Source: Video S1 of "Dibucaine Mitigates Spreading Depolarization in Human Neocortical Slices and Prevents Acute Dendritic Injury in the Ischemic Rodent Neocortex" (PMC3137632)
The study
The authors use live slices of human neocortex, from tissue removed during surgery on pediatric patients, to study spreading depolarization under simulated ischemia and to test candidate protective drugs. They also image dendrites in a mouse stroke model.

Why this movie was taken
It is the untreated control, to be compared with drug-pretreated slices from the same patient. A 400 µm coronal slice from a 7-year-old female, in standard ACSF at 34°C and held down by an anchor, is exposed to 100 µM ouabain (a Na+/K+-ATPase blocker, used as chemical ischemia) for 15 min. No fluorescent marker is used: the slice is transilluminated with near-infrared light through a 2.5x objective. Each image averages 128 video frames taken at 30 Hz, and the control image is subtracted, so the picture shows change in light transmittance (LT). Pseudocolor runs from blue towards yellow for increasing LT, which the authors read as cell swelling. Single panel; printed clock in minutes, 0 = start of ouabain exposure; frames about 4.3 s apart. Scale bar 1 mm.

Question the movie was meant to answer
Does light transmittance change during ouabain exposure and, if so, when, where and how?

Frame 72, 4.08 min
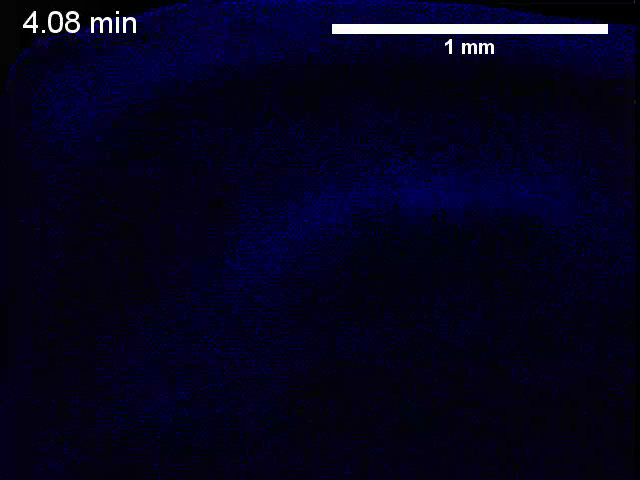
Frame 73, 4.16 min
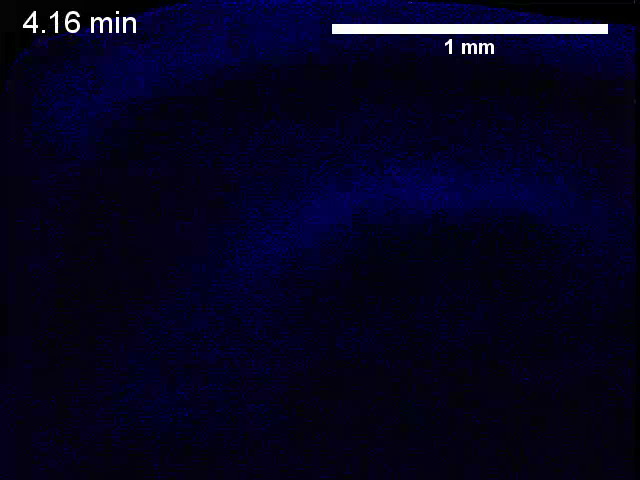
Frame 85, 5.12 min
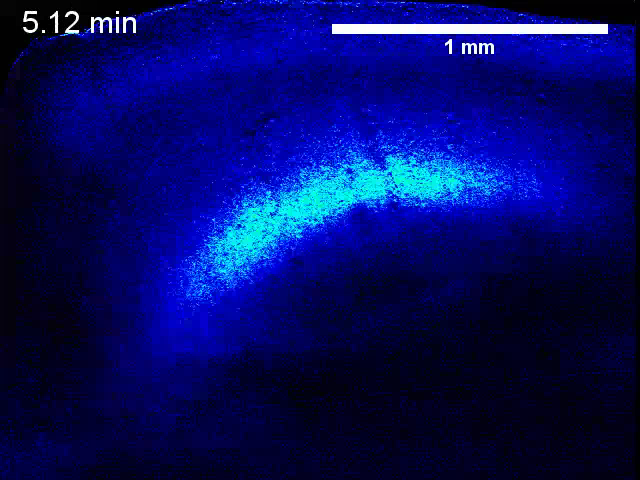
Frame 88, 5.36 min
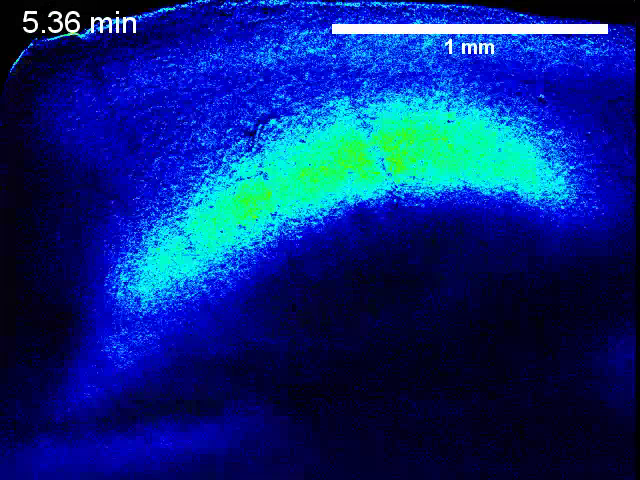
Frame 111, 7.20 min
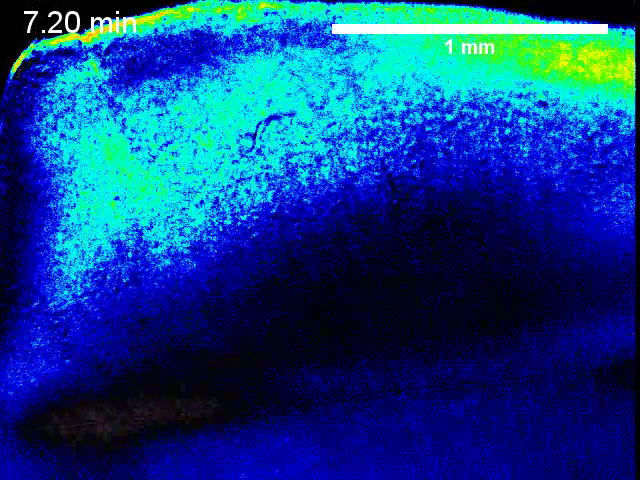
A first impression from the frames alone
Most of a millimetre of the band surges nearly together, unlike the slower spread that follows. Frames: crest and shoulder are already raised along much of the arc at 4.96 min and are strongly raised together by 5.12 min; later the ends and pial edge advance only about 1 to 2 mm/min. Inference: the first event looks like near-simultaneous threshold crossing in a primed layer, with contiguous propagation second. Phase differences in independently rising tissue would give a high apparent speed without any fast wave. Fast synaptic or axonal coupling along the layer is a more speculative alternative. The color-scale step may exaggerate synchrony.

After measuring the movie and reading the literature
A cortical layer brightens together, then edges spread
In the one untreated slice of human cortex filmed under ouabain, almost a millimetre of one layer crossed the strong-brightening level within one 5-second frame, although its faint early rise had already spread at an ordinary pace, and the ends of the band then crept outward at about 1 to 2 mm per minute.

With the sodium pump blocked throughout a slice, every region drifts toward failure at once. Does collapse start at a point and travel, or does a whole stretch reach its limit together? The first reader saw the second pattern near 5 minutes. The tests that would settle the cause, raw transmittance at higher frame rate, electrodes along the layer and blockers, cannot be run on this movie. What follows rests on one untreated slice.

The surge itself is in the pixels. At 4.96 min none of the band is past the blue-to-cyan level; at 5.04 min 0.62 mm is, and at 5.12 min 0.98 mm. The length crossing within one frame interval is 0.90-0.99 mm over all thresholds and smoothings tried for this level, and 0.84-0.97 mm at two higher levels. A single-origin wave at the paper's mean speed would cover 0.37 mm, averaging included. The ends of the same band advance at 0.8-2.1 mm/min.

Several measurements limit the claim. The faint early rise is not simultaneous: it spreads at 3-4 mm/min from near the crest, so a travelling wave that steepens on its way remains possible. The left end has a shorter upstroke, as an arriving front should, but the right end does not. Synchrony tighter than one frame depends on smoothing. Spread toward the pia is slow only for the first 0.3 mm, after which the superficial cortex also rises nearly together. If the paper's spread is a standard error, its slices may well include speeds of 5-6 mm/min.

The other two movies do not repeat the surge (0 of 2). They are drug-treated, so they neither replicate nor refute it; two to three areas rise separately in each.

My reading is local threshold crossing in a primed layer, about 55%, with a steepening ordinary wave the main rival. Cause is untested. Fast axonal or synaptic recruitment is not needed.

The paper shows the arc in Fig 2A and calls it a propagating wave with one mean speed; what I read says nothing of synchrony. The nearest published case is rat barrel cortex, where ischaemic depolarization starts in layer 4 at one or several barrels and runs along it at 1.7 mm/min. A synchronously depolarizing starting volume is an accepted idea. What is left as new is a band-shaped focus, timed level by level, in one human slice under ouabain.

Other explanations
1. Single-origin ordinary wave along the layer that steepens as it travels: 22%. For: foot at 3-4 mm/min from one earliest region; shorter upstroke at the left. Against: no shorter upstroke at the right; the strong phase needs at least 5-6 mm/min, against 0.8-2.1 mm/min at the ends of the same band.
2. Several closely spaced foci merging: 14%. For: shallow timing minima near x=257, 320 and 401-410; multi-barrel ignition known in rat. Foci 0.25 mm apart predict delays of only about 0.05 min, scarcely excluded. Against: minima only 0.01-0.03 min deep and near a dark vessel-like line. It shades into the favoured view.
3. A front rising from another depth of the 400 um slice and meeting the layer broadside: 6%. Transmitted light cannot exclude it. Tissue below the band does not cross the level in plane.
4. Fast synaptic or axonal recruitment: 2%. Untested, not needed.
5. Colour-step or averaging artefact: 1%. Levels above the step agree and the null includes averaging. The step does exaggerate the visual abruptness.

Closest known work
Nearest: PMC5736969 (opened, passages). Rat barrel cortex under OGD: depolarization starts in layer 4, in one or more barrels, and spreads preferentially along layer 4 at 1.7 mm/min. Same: mid-cortical ignition, extension along a layer, then other layers. Different: rat, OGD, travelling fronts; no near-simultaneous surge of almost a millimetre in the passages read.
PMC8094470 (opened, passages): its introduction states that SD starts from a focal critical volume depolarizing synchronously (~1 mm3), then propagates at 2-6 mm/min; its focus area was larger under OGD or hypo-osmotic medium. Same in kind; rat, and focus area only, not arrival time along a layer.
PMC8663723 (opened, passages): hippocampus; initial bursts nearly synchronous in CA3 and CA1, DC shift delayed.
PMC3819273 (opened, passages): ouabain gives a slow then abrupt depolarization in thalamic neurons; several initiation sites in a slice under OGD.
PMC10034194 (opened, passages): no match.
Left as new: level-by-level timing in one human ouabain slice, showing an elongated band-shaped focus.

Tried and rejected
- Colour-scale artefact: rejected by crossings at several levels.
- Averaging and sampling: the simulated fixed-waveform front gave 0.37 mm per frame at 2.31 mm/min for all levels and rise times. A steepening front was not simulated.
- Smoothing: the one-frame length is stable; the half-frame length is inflated by smoothing and is no longer relied on.
- Whole-map median speeds set aside: slow outer margins dominate.
- S100 minimum of 3.35 min at x=378: noise outlier.
- True half-maximum timing not attempted: the colour scale cannot be safely inverted.
- Laminar identity not established: no histology.

